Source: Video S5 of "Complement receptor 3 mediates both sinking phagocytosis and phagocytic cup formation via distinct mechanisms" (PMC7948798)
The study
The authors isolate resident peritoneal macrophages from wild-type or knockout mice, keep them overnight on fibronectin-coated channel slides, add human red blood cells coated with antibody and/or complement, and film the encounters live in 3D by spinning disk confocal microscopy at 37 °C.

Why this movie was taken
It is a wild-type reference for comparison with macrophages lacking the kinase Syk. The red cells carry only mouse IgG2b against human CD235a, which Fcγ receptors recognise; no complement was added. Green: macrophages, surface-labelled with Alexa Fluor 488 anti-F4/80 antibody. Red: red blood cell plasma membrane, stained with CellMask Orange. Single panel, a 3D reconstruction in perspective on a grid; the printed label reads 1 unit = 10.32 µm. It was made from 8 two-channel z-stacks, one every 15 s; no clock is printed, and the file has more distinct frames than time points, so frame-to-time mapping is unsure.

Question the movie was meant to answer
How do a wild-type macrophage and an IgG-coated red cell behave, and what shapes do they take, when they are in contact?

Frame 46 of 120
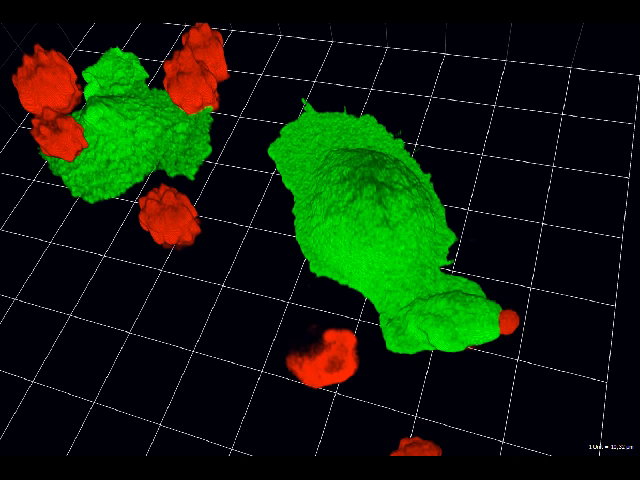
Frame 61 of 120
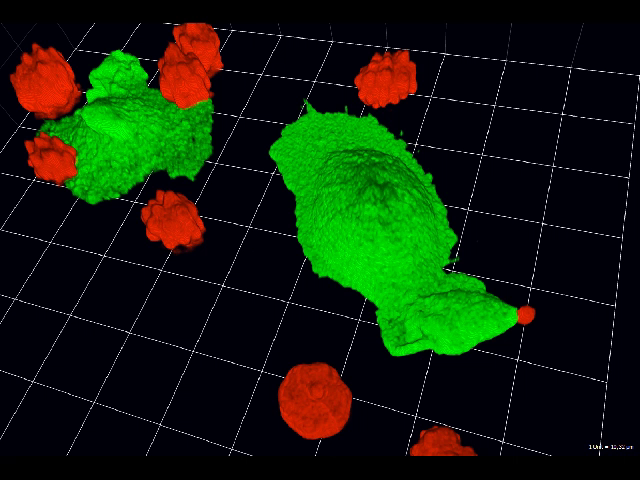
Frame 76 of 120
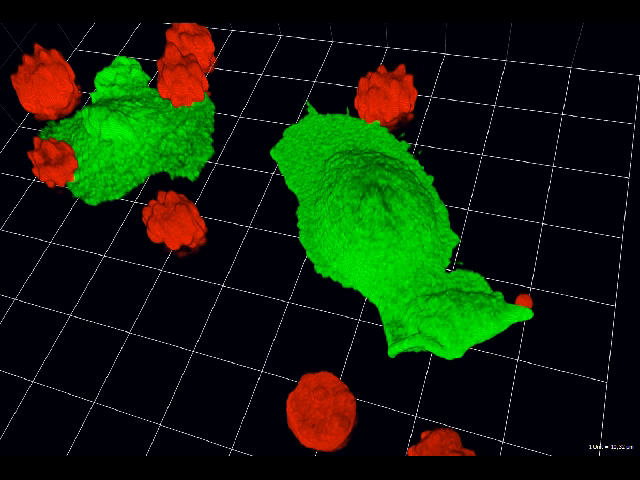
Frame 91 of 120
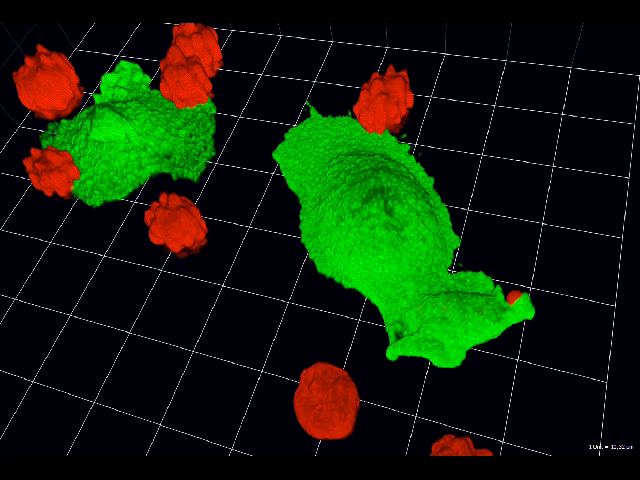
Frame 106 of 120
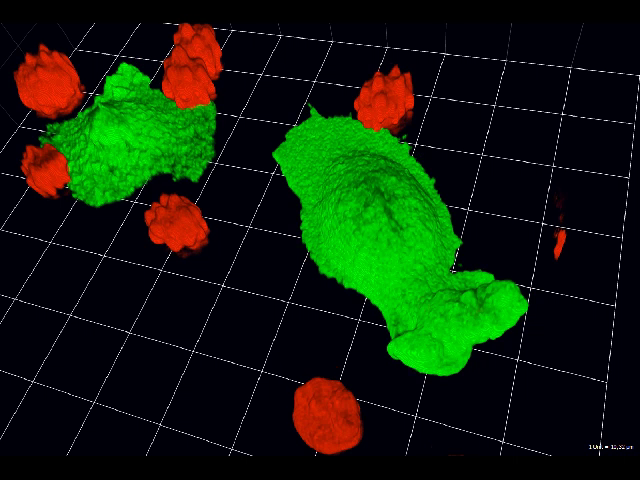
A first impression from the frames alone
The macrophage necks its target into a bead, probably severs it, and still swallows both pieces. The macrophage narrows the exposed red cell from a broad dome to a bead about 2 to 2.5 µm wide. By frame 61 the F4/80-labelled mouth is narrower than the bead, so the rim is squeezing rather than following the target's original curve. At frame 76 the bead sits beside the tip instead of capping it, and by frame 106 it is covered. The notes on Video S4, apparently the same encounter in projection, report that the joining thread is lost and that both pieces end under macrophage membrane. Biting and whole engulfment are usually treated as alternative outcomes for an antibody-coated target. Here one cup may do both within about a minute. Squeezing is well supported, severing is inferred, and a contractile actomyosin rim is a guess because neither actin nor myosin was imaged.

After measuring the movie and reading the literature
Macrophage pinches off a red cell's tip
In one filmed encounter a macrophage swallowing an antibody-coated red blood cell squeezed its last exposed part into a bead on a thin thread, the thread disappeared within 15 seconds, and both pieces probably stayed with the macrophage; the source paper already describes such tips as pinched off.

A macrophage swallowing a soft, antibody-coated red cell must close its cup over the last exposed part. In this encounter the cup closes so tightly that the red cell is squeezed out through the mouth as a bead.

What could not be tested comes first. No cytosolic dye, bleaching, outside-inside stain or actin and myosin imaging exists in these files, so fission, sealing and the force source are inferred. The clear case is 1 of 5 wild-type ingestions viewed.

The squeezing is real. Video S5 holds eight time points, 15 s apart. Exposed red area falls from 2024 to 281 px in the first minute, and at 60 s the mouth is 10 px wide beside a 20 px bead. The bead then lies beside the tip, is half covered, and is hidden by 105 s.

Severing can be examined in Video S4, apparently the same encounter in projection. At 60 s a thread about 0.5 µm wide joins bead and body; at 75 s the gap is at background. A planted thread at half the earlier brightness would have been seen; one at a quarter would not. A faint tether therefore remains possible.

Whether both pieces are swallowed is less secure. The bead's measurable red falls from 23.9k at 75 s to 17.3k at 90 s and 5.7k at 150 s, and it is not found at 165 s. A bead touching the main body appears at 180 s and ends at 23.8k. Overlap and depth may explain this, and the path is continuous, but a second bud or a rejoined bead is not excluded. The late bead sits amid F4/80 signal, about 0.5-0.6 µm from the body.

The repeat is weak. In S2 a trailing spot separates at a strict threshold in 6 of 14 sampled time points, once at a looser one, and never at the loosest. S1 and S6 show no detached piece, although opaque rendering could hide one. Syk-knockout cells in S7 form no cup.

The source paper already reports the event. It calls S4 and S5 'a nice example of the tip of an hRBC being pinched off by cup closure', says this is frequent, and suggests that it lyses cells. Figure 1B arrows a tip and Figure 12A draws both pieces inside one macrophage; Figure 11 shows an ingestion without it. The nearest other paper, on soft gel particles, shows myosin-II rings at constrictions and attempted partial eating. Left as new are only sizes, timing and a detection limit, and a tentative reading of bite and swallow by one cup.

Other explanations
1. Rim only follows the target's curve. Against: 10 px mouth beside a 20 px bead, and a thread. About 2%.
2. A thin tether remains. For: threads below about 30% of the 60 s brightness are undetectable; 15 s sampling. Against: bead moves sideways freely and is apart at 195 and 225 s. About 16%.
3. The late bead is a second bud from the main body, or the first bead rejoined and left again. For: nothing found at 165 s, the body has a pointed end at that time, and the 180 s bead touches the body. Against: path is continuous (477,342 at 150 s to 466,351 at 180 s) and final size and red match 75 s. About 20%.
4. Bead dims because it leaves the imaged depth or is shaded. Would explain; cannot be tested in a projection.
5. Bead covered but not sealed. For: S5 is an opaque render from one side, S4 is a projection. About 15%.
6. Passing fragment or spontaneous bleb. Against: continuous with the body at 60 s, neck at the green rim. About 3%.

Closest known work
Nearest: the source paper PMC7948798 (opened, passages): same movie, same event, drawn with both pieces inside. Left as new: only sizes, timing and the detection limit.
PMC8585483 (opened, passages): macrophages squeeze antibody-coated soft gel particles to dumbbells, with myosin-II rings; attempted partial eating in about 14% of events; these particles cannot be severed. Cites the source paper for constriction and Swanson 1999 for red cells squeezed by two macrophages.
PMC12716991 (opened, passages): low target tension favours nibbling; one vesicle switched from nibbling to whole engulfment as tension rose. No severing by cup closure in the passages read.
PMC8191298 (opened, passages): commentary on the source; no pinching passage found.
PMC3022012 and PMC13142426: abstracts only.

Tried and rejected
My first draft said the bead persists with unchanged red content for 150 s; a check contradicts this and the claim is withdrawn. S2 as a clean repeat: narrowed, since separation depends on threshold. S5 render hiding the thread: checked in S4 with a detection control. Uncertain frame-to-time mapping: resolved. Main-body red after 165 s not used, as it leaves the measuring box. S5 sizes in µm not used, because of perspective. Frames 29, 36 and 43 in a check are held copies of the time points at 26, 33 and 40. Literature searches for red-cell fragmentation or combined bite and engulfment gave nothing closer.

